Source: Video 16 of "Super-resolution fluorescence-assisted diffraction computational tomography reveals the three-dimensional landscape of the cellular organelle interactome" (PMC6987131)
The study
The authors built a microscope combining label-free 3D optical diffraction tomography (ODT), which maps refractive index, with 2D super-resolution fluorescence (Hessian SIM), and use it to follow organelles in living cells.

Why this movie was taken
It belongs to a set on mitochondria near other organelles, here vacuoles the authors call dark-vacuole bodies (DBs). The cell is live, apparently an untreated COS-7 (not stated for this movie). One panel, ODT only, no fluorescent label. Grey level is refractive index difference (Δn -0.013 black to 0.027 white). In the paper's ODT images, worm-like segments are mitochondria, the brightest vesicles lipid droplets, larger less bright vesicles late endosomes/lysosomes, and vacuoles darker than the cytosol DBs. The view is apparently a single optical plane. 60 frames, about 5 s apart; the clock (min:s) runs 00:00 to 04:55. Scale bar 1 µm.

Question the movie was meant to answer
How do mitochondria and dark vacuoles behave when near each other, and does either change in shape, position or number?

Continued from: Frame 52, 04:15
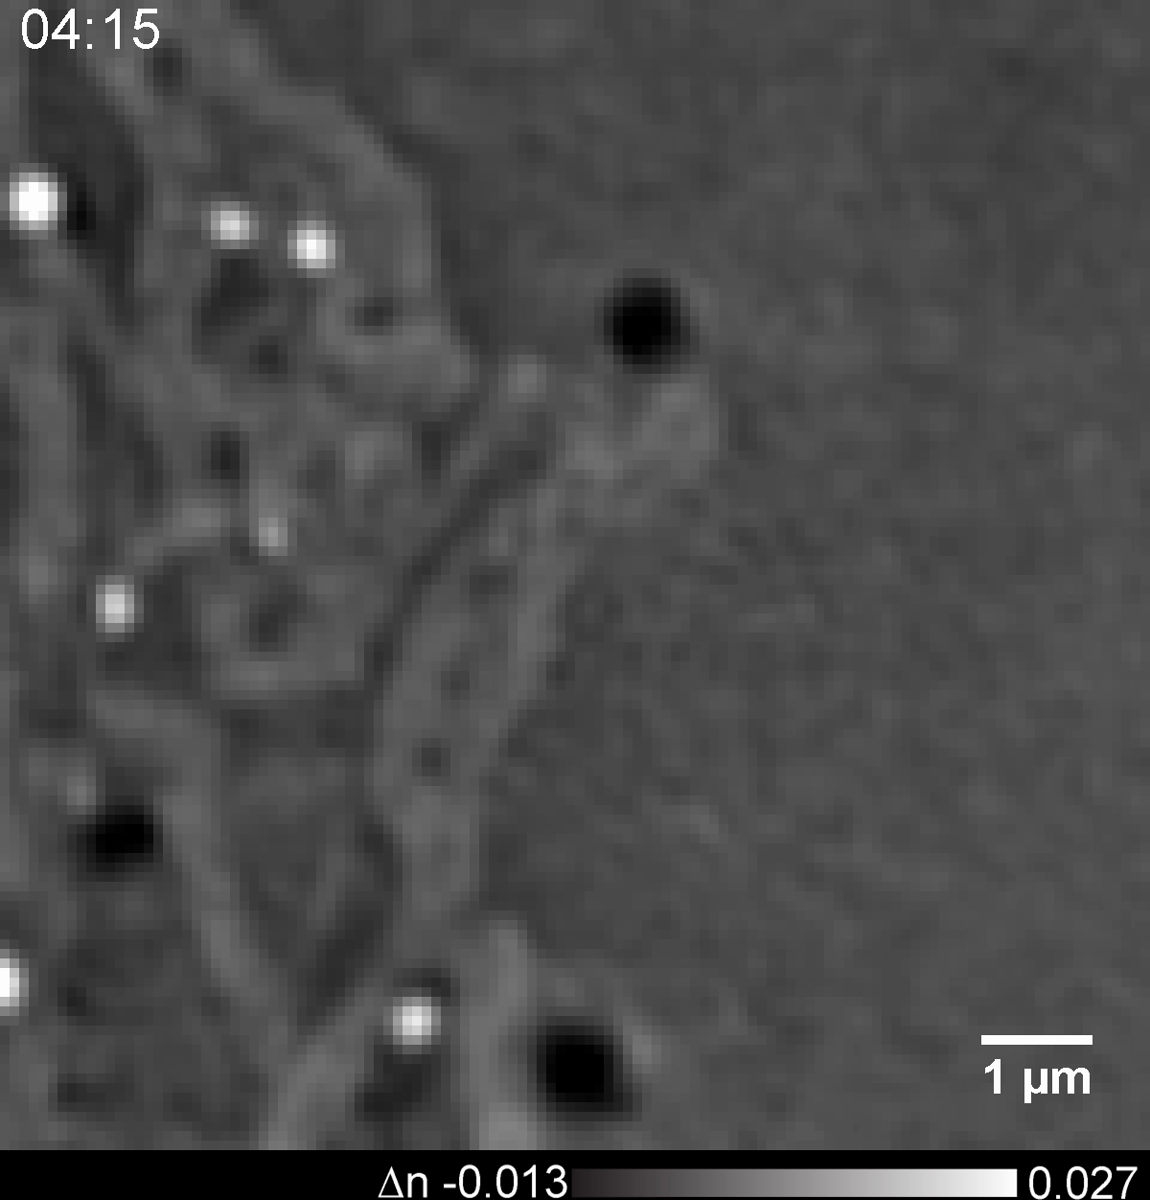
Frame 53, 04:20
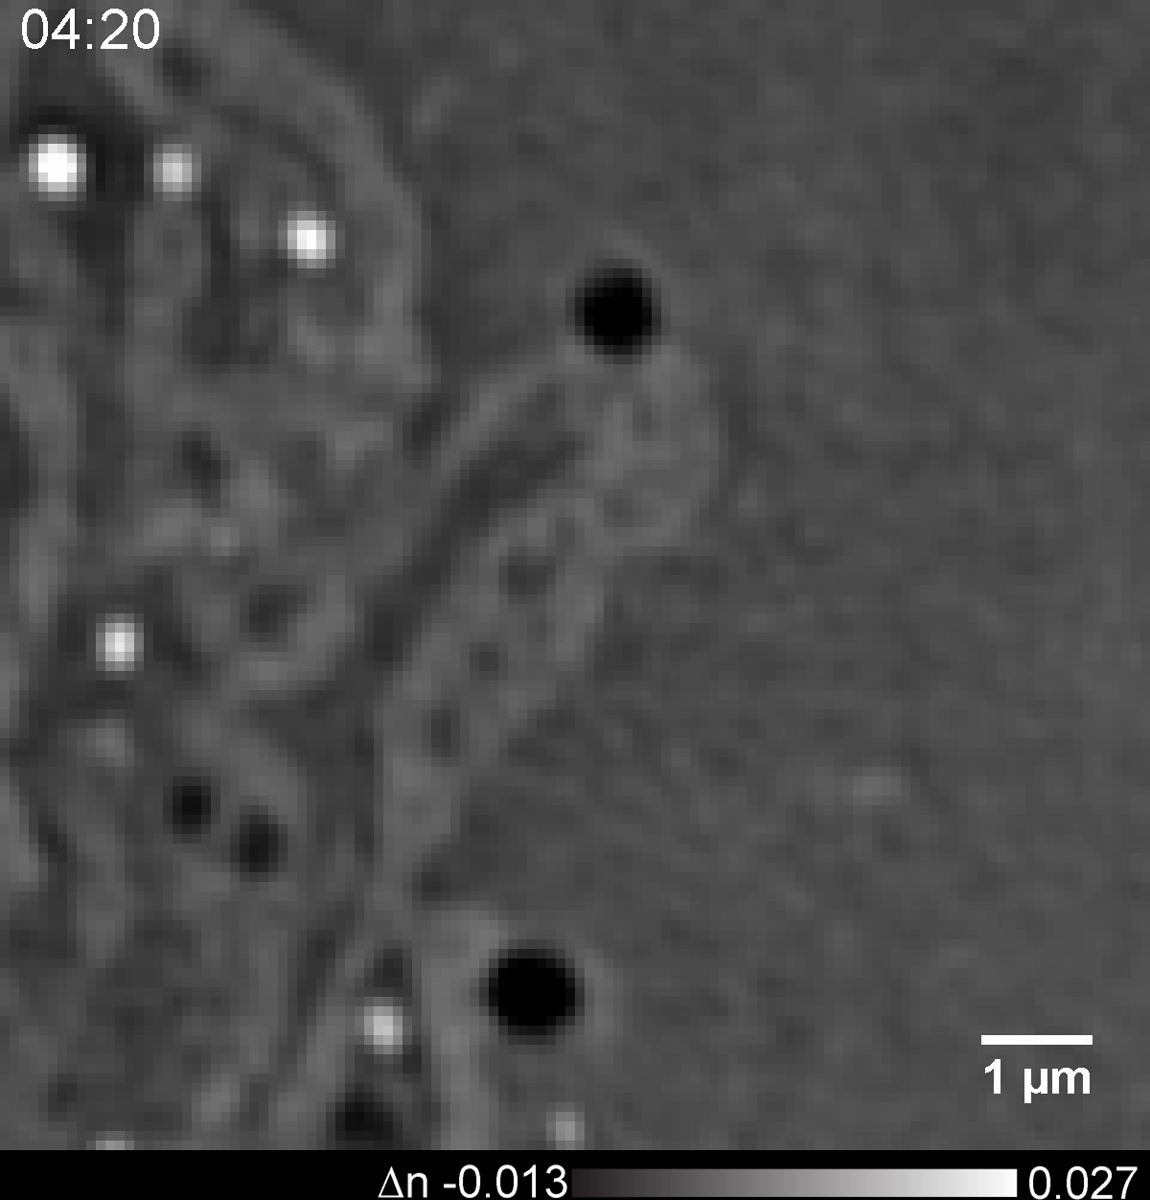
The deep vacuole, angular at 04:15, is replaced by two small round ones, each about 0.4 µm wide and roughly 0.7 µm apart, beneath a mitochondrial arch. Fission is possible, but the angular body may already have been two touching vacuoles that then separated, or others may have entered focus; one 5 s step with no visible neck cannot show a change in number.

The large vacuole slips back about 0.3 µm, unchanged in size, and now sits on the outside of its mitochondrion's tip. The upper limb reaches the vacuole again and the loop reopens below it, so the two remain neighbours although the vacuole is no longer enclosed. This supports a sliding or renewable association over a fixed tether.

The second vacuole runs about 0.8 µm inward along the network, staying round, while the adjacent mitochondrial end bends over it. Bending around a passing vacuole thus recurs. One upper lipid droplet travels about 0.7 µm while its former partner barely moves, confirming that they are separate.

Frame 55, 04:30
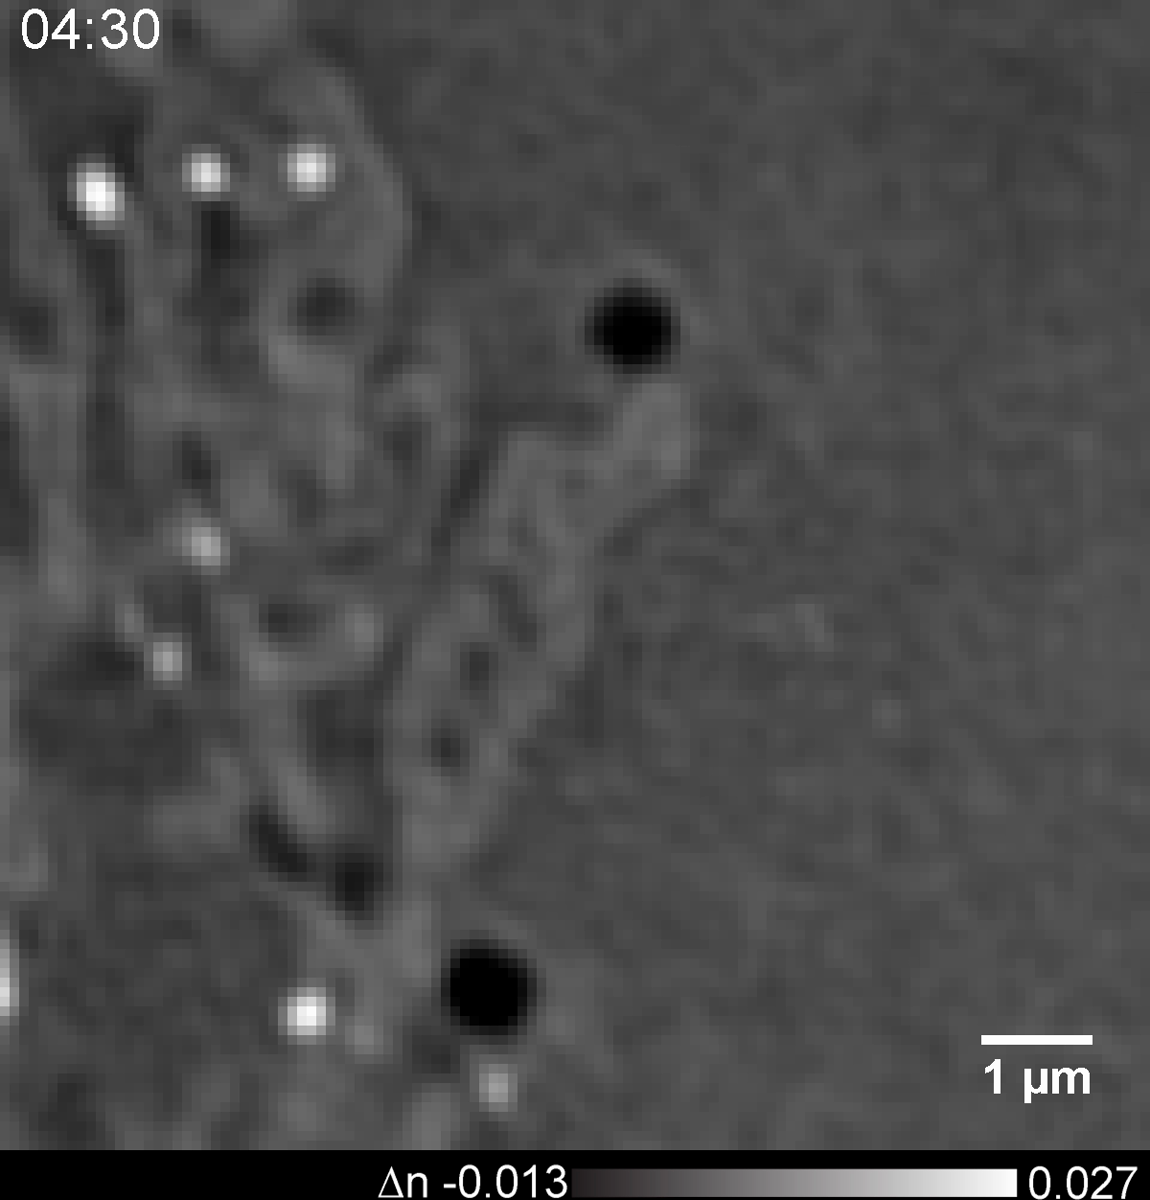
The large vacuole and its mitochondrion part further, although they remain neighbours. The vacuole barely moves at first, then shifts about 0.35 µm outward and toward the mitochondrial tip, round and unchanged in size. Meanwhile the upper mitochondrial limb steepens and then no longer reaches the vacuole by 04:30, leaving a blunt process just below it. Because the limb changes while the vacuole is nearly still, mitochondrial retraction or remodelling is likelier than pulling by the vacuole; division or tilt could also hide the limb.

The two deep vacuoles move together, about 0.5 µm inward and then roughly 1 µm back outward, staying 0.8–0.9 µm apart. The inner one becomes elongated, with a dark bridge toward its partner at 04:30. They may be touching, tethered or joined by a neck, so the apparent rise in number at 04:20 may not have been completed fission.

The second vacuole moves another 0.4 µm inward, then shifts about 0.3 µm without filling or emptying. An additional lipid droplet brightens deeper in, probably entering focus.

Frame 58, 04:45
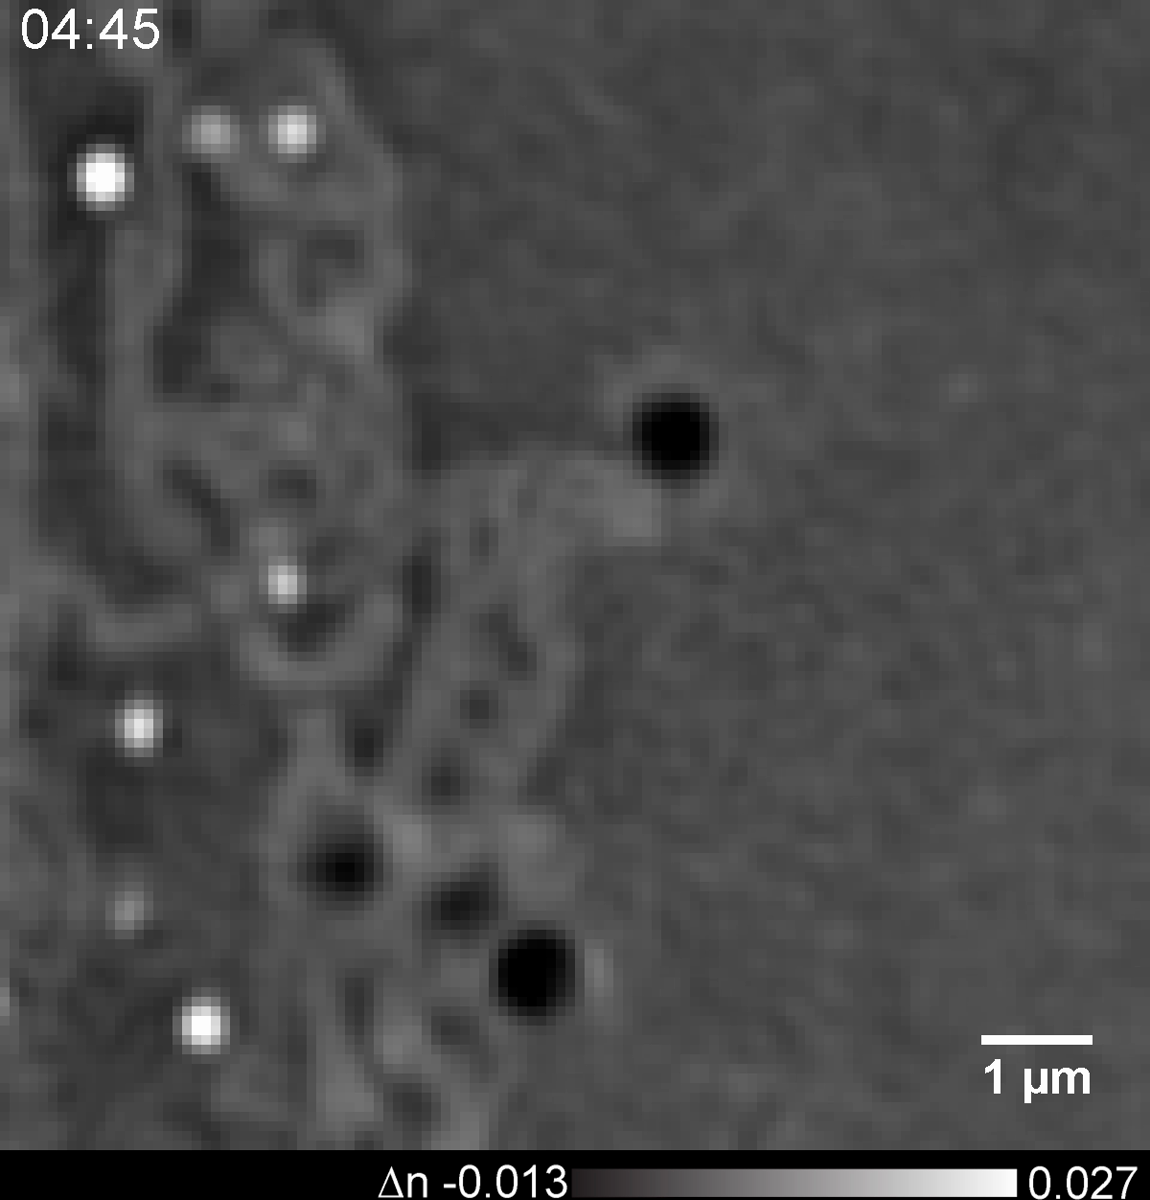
The large vacuole and its mitochondrion regain close association, now from outside the loop. The vacuole moves about 0.35 µm, then 0.6 µm, toward the mitochondrial tip and slows by 04:45. The tip folds down ahead of it, turning the diagonal process into a nearly horizontal one. This fits pushing on a flexible tubule, although mitochondrial retraction or a shared track could produce the same movement. The vacuole stays round but is now only about 0.67 µm wide, roughly a fifth less than at the start, with its lumen still at the bottom of the index scale. A slow loss of fluid would do this; so could drift of its widest section out of the plane.

The deep vacuoles move outward together by 04:35 as two distinct dark bodies, then separate to about 1.1 µm by 04:45, with brighter material between them. The bridge at 04:30 was therefore probably elongation or overlap rather than a lasting neck, but this does not establish how the pair arose. The outer one lies close to the second large vacuole, and they stay separate, with no fusion.

A mitochondrial spur beside this group projects at 04:40 and becomes a blunt lobe by 04:45, suggesting continued remodelling or tilt.

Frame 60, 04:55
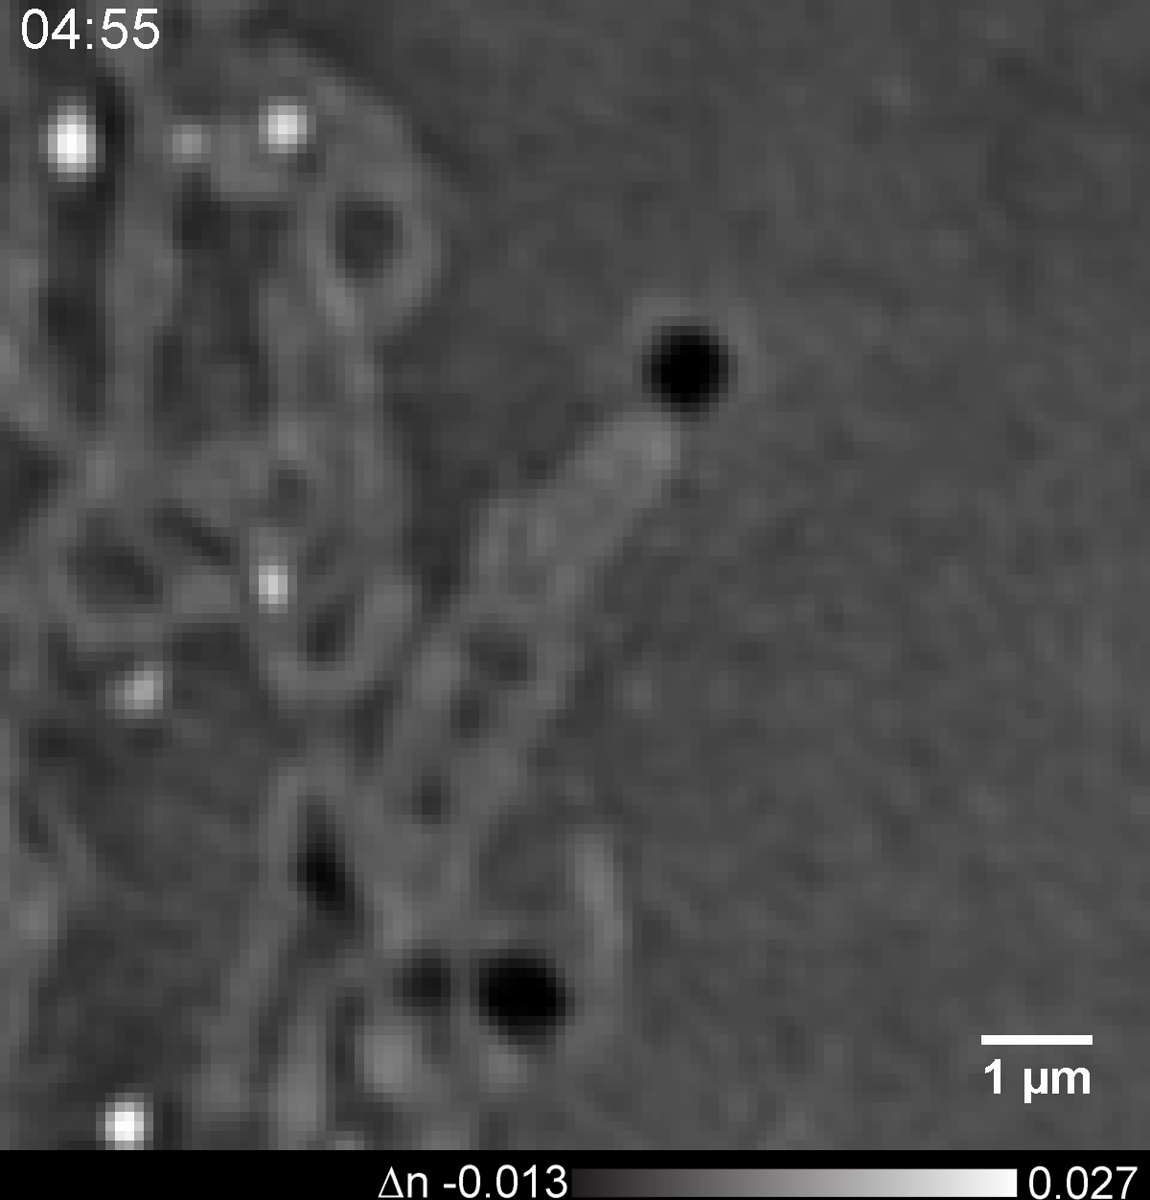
The large vacuole backs away from the network's lower part, and the mitochondrial tip follows it. The vacuole moves about 0.4 µm, then 0.2 µm, round and about 0.65 µm wide, while the folded tip straightens into a diagonal process ending against it. Following a retreat weakens the pushing I favoured at 04:45; a renewable tether, elastic recoil or a shared track fits better.

The outer deep vacuole shifts about 0.7 µm around the second large vacuole by 04:50, then stops, keeping their centres nearly 0.9 µm apart. They may be loosely coupled, but remain separate. A mitochondrial rod stands along the second vacuole's outer side by 04:55. The inner deep vacuole apparently shifts inward and returns, ending wedge-shaped between converging mitochondria, perhaps squeezed, unless another entered focus.

Over the movie, the large vacuole repeatedly reversed while its mitochondrion reshaped, partly released it and re-associated. Its visible width fell gradually from about 0.84 to 0.65 µm, most of it after 01:45, so it probably lost fluid, though a slow shift in depth is not excluded. Neither vacuole fusion nor fission is established; changes in number could reflect focus.

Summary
Mitochondria and dark vacuoles share a crowded cytoplasm where each can move and reshape the space around the other. Motors on microtubules probably drive the vacuoles' runs, pauses and reversals; no tracks or motors are visible. One vacuole, about 0.84 µm wide, starts deep among the mitochondria (00:00), makes fast runs (00:15–00:30), and comes up against an outer mitochondrion (01:05) that had already begun to bow outward and then bends around it (01:20–01:35). From 01:45 to 03:45 the mitochondrial bend largely follows its advances and retreats, forming an arch, hook and taut tent (02:50). The vacuole then moves inward without the bend (03:55), meets a club-shaped mitochondrial end (04:05), slips past it, and finishes outside the tip, about 5 µm from its start and only about 0.65 µm wide (04:55). A second vacuole of about 0.8 µm enters by 03:00 and is arched over only intermittently. Smaller dark vacuoles darken, fade and pair, probably partly by crossing the plane. Lipid droplets meet and separate; apparent mergers are overlap.

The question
The movie answers partly. Position and mitochondrial shape are clear: the large vacuole travels repeatedly in both directions, and its mitochondrion bends, tightens, opens and straightens beside it (01:35, 02:50, 04:05, 04:55). Their association is persistent but loose, since bend and vacuole move together at 02:05–02:35 yet separate at 03:55 and 04:30. The vacuole stays round, looking stretched only while moving fast (00:25; the second at 04:05 and 04:15). Its visible width does change, falling by about a fifth, mostly after 01:45, while the second keeps close to 0.8 µm for most of its time in view. Number is unresolved: two small vacuoles replace one angular body at 04:15–04:20, but focus could explain this. Mitochondrial fission or fusion, true contact, and who pulls whom remain unproven.

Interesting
First, the mitochondrial bend follows the large vacuole outward and back (02:05–02:50), then lets it slip (03:55, 04:15). This could mean a renewable tether, elastic recoil or a shared track; the early bow (00:45–01:00) runs ahead of the vacuole, so pushing is not the whole story. In another movie of this set a mitochondrion also curves around a similar vacuole and straightens after it moves on. I am confident of the co-movement, unsure of the cause. Label microtubules and contact-site proteins in fast 3D, then depolymerise microtubules or trap the vacuole optically.

Second, the large vacuole narrows from about 0.84 to 0.65 µm while its lumen stays at the bottom of the index scale. If it is a sphere, it loses roughly 40–50% of its volume. In macrophages, macropinosomes shrink as ions leave and water follows (PMC9203271), and a similar fluid loss is my best guess; that this vacuole is a macropinosome or endosome is also a guess. A slow shift of about 0.25 µm in depth could mimic the narrowing, although in a companion movie a vacuole that appears to go out of focus pales as it narrows, and this one does not. Test with full 3D stacks, fluid-phase dextran, Rab5/LAMP1 markers and osmotic shifts.

Third, a mitochondrial end appears ringed around a darker spot at 00:00, 01:35, 02:50 and 04:55, but not at 04:05. It may curl into a loop, or enclose cytosol or a small vacuole. The ringed appearance is clear; its continuity and 3D form are uncertain. Matrix and outer-membrane labels with volumetric imaging would distinguish these.

